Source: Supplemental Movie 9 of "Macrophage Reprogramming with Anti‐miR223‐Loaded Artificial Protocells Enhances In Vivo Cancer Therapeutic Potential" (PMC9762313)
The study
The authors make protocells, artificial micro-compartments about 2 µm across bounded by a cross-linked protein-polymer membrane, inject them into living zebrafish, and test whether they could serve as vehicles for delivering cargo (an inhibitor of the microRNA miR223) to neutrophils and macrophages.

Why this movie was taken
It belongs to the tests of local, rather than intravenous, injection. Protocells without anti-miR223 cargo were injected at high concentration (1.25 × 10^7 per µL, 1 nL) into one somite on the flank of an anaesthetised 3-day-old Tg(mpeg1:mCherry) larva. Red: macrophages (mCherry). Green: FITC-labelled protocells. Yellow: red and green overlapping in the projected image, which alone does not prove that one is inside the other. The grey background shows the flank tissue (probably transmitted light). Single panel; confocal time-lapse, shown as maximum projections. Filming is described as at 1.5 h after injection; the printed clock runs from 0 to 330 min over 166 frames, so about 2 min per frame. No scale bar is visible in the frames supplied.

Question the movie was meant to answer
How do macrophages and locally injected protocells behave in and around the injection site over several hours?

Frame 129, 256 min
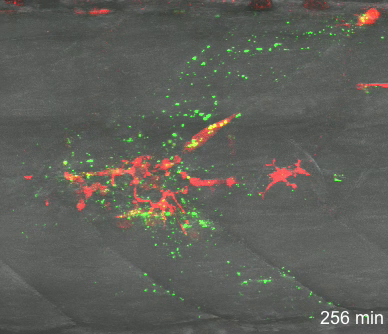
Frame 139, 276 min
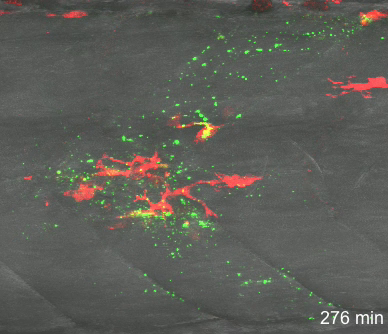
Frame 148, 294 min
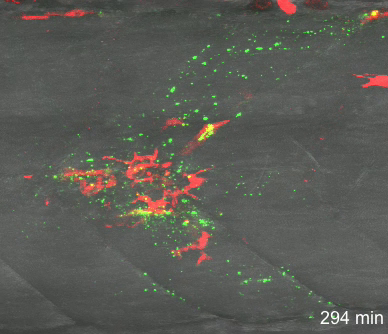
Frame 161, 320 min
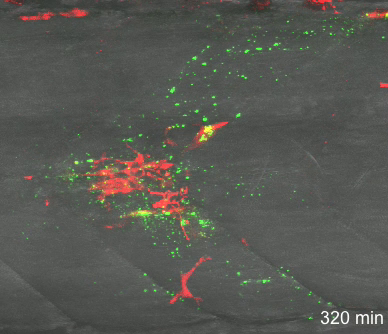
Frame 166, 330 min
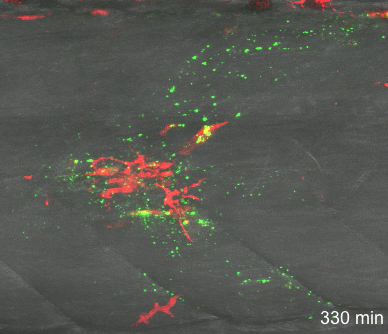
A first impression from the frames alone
A smooth, oval, very bright mCherry cell appears briefly and ignores the deposit. Seen: at 300 min a compact ellipse with no processes lies beyond the deposit. It is absent there at 294 and 310 min, and every other macrophage nearby is branched or spindle-shaped. A similar smooth body sits at the dorsal edge at 292 to 294 min. The notes do not describe it. Inference: if both are one cell, it crossed roughly half the field height in about 6 min, far faster than the other macrophages here. It could be a cell gliding in the skin, a cell in a vessel, or an amoeboid mpeg1-positive cell. Known: mpeg1 reporters can also label some cells other than classical tissue macrophages, including metaphocytes in zebrafish skin.

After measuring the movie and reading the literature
A smooth macrophage-like cell probably inside a vessel
A smooth, bright oval cell seen in a single frame lies over the path of a small trunk blood vessel and points roughly along it, so it is probably a macrophage-lineage cell carried by the blood, although no vessel label or depth data can prove that it was inside.

What cannot be tested comes first: the movie has no vessel label, depth or control injection, and no frames between the two sightings. All below rests on one oval, in one frame of 166, in one larva.

The first reader's oval is real. In frame 151 (300 min) a smooth red ellipse about 22 x 10 um lies tailward of the protocell deposit; it is absent in frames 150 and 152. A similar blunt body sits at the dorsal edge for four frames, 147 to 150, almost motionless and cut by the image border. If they are one cell, it moved about 127 um within one 2-min interval, not 6 min.

The most telling point is where the oval lies. Dim red specks flicker at changing places; added over 92 frames, without the event and nearby macrophage passages, they draw a narrow kinked line behind the deposit. The authors mark an intersegmental vessel of that shape in Fig. S6C, and protocells in Movie S8 draw a like path. The oval overlaps this line as well as only 1.3% of random placements do. The fit is not perfect: its axis is tilted 10 degrees from the line, and a 15-degree turn would overlap slightly better. The only other one-frame red body, at frame 135, is on the same line, though it might be a piece of a nearby macrophage.

The best reading, about 80%, is a macrophage-lineage cell in the blood, briefly slowed and swept on. That it was inside the vessel, and that it was slowed, are inferred. Against it: larvae usually have few or no circulating macrophages, and heart injury did not significantly raise them; one tissue macrophage also appears abruptly, at frame 22, but stays; speck counts show no stop in flow; no convincing case was found in 4 other movies, of which 2 were searchable. Debris outside the fish, or a macrophage on the vessel, is not excluded. A skin metaphocyte is unlikely at this age. Whether the dorsal body is the same cell is an even bet, and 'ignores the deposit' is untested.

The paper does not mention it in Figs. 2, 3 and S6 or the passages read; Figs. 5 and S7 were not viewed. The nearest paper, PMC7604347, already reports circulating mpeg1+ cells 6 h after tail wounding. Only one probable sighting in a trunk vessel after somite injection is left as new. That local particles put macrophages into the blood is untested.

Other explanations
1. Skin metaphocyte or amoeboid skin cell (about 4%). FOR: such mpeg1+ cells are compact and motile. AGAINST: described in skin at about 15-22 days, not 3 days (PMC7237208); a skin cell need not follow the vessel. 3-day skin was not tested here.
2. Shed cell or debris outside the larva (about 7%). FOR: sudden, smooth, dorsal body at the field edge. AGAINST: overlap with the path (1.3% by chance); larvae mounted in agarose. No depth data exclude it.
3. Extravascular macrophage entering depth range or rounding on or beside the vessel (about 8%). FOR: abrupt appearance at frame 22; perivascular crawling is the commoner route in PMC7604347. AGAINST: the frame-22 cell stayed for many frames; the oval leaves nothing at 150 or 152.
4. Imaging artefact (about 1%). AGAINST: cell-sized, sharp, no spliced frame.
Two unrelated cells (about 50%) is compatible with the vessel reading of the oval.

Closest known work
PMC7604347 (opened; nearest): larvae have almost no circulating macrophages unless injured; after tail transection mpeg1:mCherry+ cells are in the blood at 6 h, and macrophages roll and leave the haematopoietic tissue; after heart injury there was no significant rise. Same: reporter, larvae, injury, similar time (here about 6.5 h after injection). Different: tail or heart injury. Left as new: only a single probable sighting in an intersegmental vessel after somite injection of particles.
PMC7447064 (opened): phagocytes carry yeast into and through larval blood. Different: infection, cargo.
PMC5747476 (opened): trunk vessel circuit and near-occlusion of narrow vessels by red cells. Different: erythrocytes.
PMC7237208 (opened): motile amoeboid skin mpeg1+ cells and metaphocytes, later in development.
PMC5871003 (not opened): blood monocytes in larval eye tuberculosis.

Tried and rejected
Trail between the two sightings: none at frame 151, and no frames in between. Blocked flow: speck pixels 36, 44, 28, 16 (frames 147-150) and 16, 63, 28, 40, 12, 6 (152-157); low values on both sides of the event, no clear stop. Repeat in S5 and S7: no convincing case; these image the caudal vessels at other intervals, so this is a weak negative. Smooth outline as unique: rejected; a resident dorsal macrophage near (371,16) reaches solidity 0.95, which also contradicts 'every other macrophage is branched or spindle-shaped' taken across the whole movie. 'Ignores the deposit': not testable from one frame. Flow direction, artery or vein: not resolvable at 2 min.

